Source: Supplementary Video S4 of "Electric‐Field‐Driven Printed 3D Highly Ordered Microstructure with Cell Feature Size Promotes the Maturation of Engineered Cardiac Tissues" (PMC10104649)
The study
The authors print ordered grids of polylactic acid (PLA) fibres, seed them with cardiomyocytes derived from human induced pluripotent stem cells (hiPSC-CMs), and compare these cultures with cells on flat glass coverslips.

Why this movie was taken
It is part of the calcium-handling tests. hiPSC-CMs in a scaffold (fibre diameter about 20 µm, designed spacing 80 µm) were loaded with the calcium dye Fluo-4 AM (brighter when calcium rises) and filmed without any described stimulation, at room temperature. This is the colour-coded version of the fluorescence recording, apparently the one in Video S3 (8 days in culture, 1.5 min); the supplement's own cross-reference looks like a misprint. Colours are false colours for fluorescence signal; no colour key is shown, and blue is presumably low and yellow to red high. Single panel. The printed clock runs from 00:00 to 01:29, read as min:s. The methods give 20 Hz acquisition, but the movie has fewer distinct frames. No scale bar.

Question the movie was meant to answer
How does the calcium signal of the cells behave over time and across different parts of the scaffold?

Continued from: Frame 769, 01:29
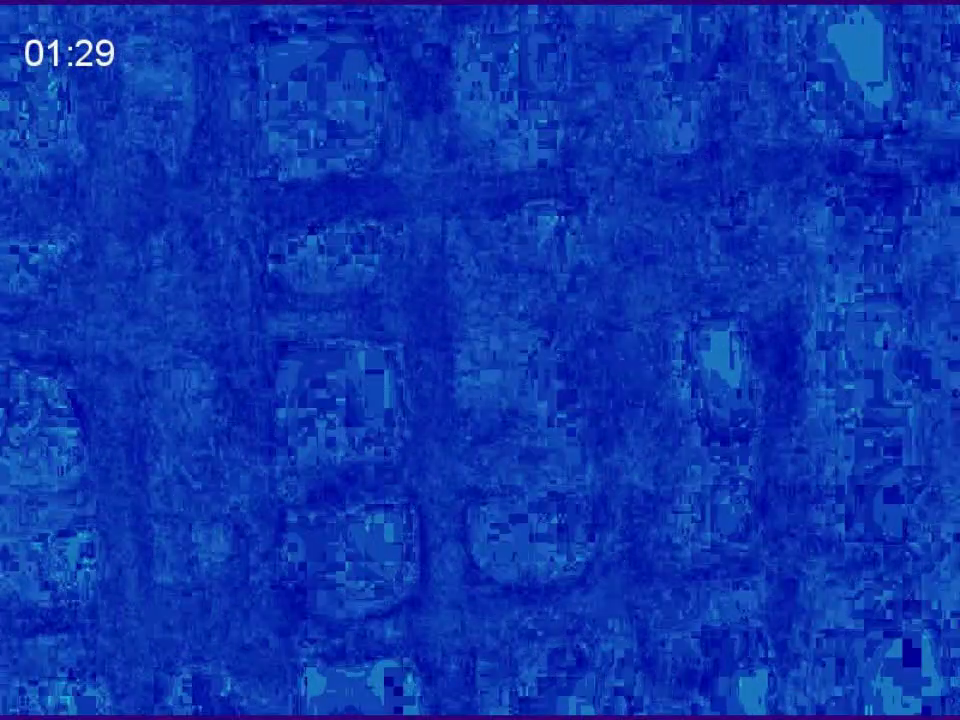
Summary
The cardiomyocytes form a coupled network on the PLA grid and fire without described stimulation. Each beat probably begins with a spontaneous depolarisation that opens L-type channels and triggers sarcoplasmic reticulum release. SERCA, helped by the sodium-calcium exchanger, then clears the calcium. Fluo-4 reports only the calcium, so these steps and gap-junction coupling are inferred from other work; L-type entry, ryanodine-receptor stores and SERCA all shape hiPSC-CM transients (PMC3069979).

After the transient already falling at 00:00, 19 grid-wide beats follow. Signal rose within about half a second, lost half of its rise in about 0.4 to 0.5 s and most of it within a second, and left a slow tail. Intervals lengthened gradually from about 2.3 to 2.9 s up to 00:15, to 3.1 s by 00:24, 3.8 s by 00:35, 4 s by 00:39 and 4.8 s by 00:48. A true pause of 13.6 s followed, ending at 01:01. Later beats began at 01:07, 01:16 and 01:24, and the network was quiet at 01:29. Cells along openings usually swung most, one stretch was late and slow, and some fibre lengths barely rose. Resting signal never built up.

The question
The movie answers this mostly. Over time, it shows repeated spontaneous transients that return to a low level (high at 00:02, 00:04 and 00:10; low at 00:12, 00:47 and 01:29) and a rhythm that slows, pauses and becomes irregular. Beat size relative to rest stays about 0.55 to 0.64 throughout, also after the pause. Across the scaffold, most responding cells reach half of their rise within about 50 ms of each other, with no local firing in the pauses. Coupling is therefore likely, but no wave, origin or speed is resolved. Without a colour key, absolute calcium cannot be read, and this movie alone cannot show what the scaffold changes relative to glass.

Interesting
1. Intervals lengthen and become irregular, yet beats still reach the whole grid at full relative size. This suggests slowed pacemaking rather than lost coupling. I am confident of the slowing, not its cause. The 14-day scaffold movie also slows while filmed, from about 2.3 to 3.5 s, which hints at recording conditions. In other work hiPSC-CM beating slows on cooling and stops near 20 °C (PMC10098744). Controlled temperature and light dose would separate cooling from light effects; pacing would test excitability.

2. The horizontal arm of the L-shaped stretch in the upper grid rises about 0.14 s late and keeps about 40% of its rise a second after the peak, against about 10% for the grid, so it is still raised at 01:09 and 01:26. It moves little on the upstroke, so slow calcium handling or delayed activation is likelier than contraction. The central vertical fibre length and those at upper and lower right are different: they rise on time by only 15 to 20% and are bright at rest. Voltage dye, a contraction blocker, and troponin and connexin-43 staining would help.

3. The resting signal falls by about a third over the recording. It keeps falling by about 0.5% per second through the beat-free pause, and the weakly responding fibre lengths fade most (about 45%). Bleaching or dye loss is therefore likelier than falling resting calcium. A ratiometric indicator would test it.

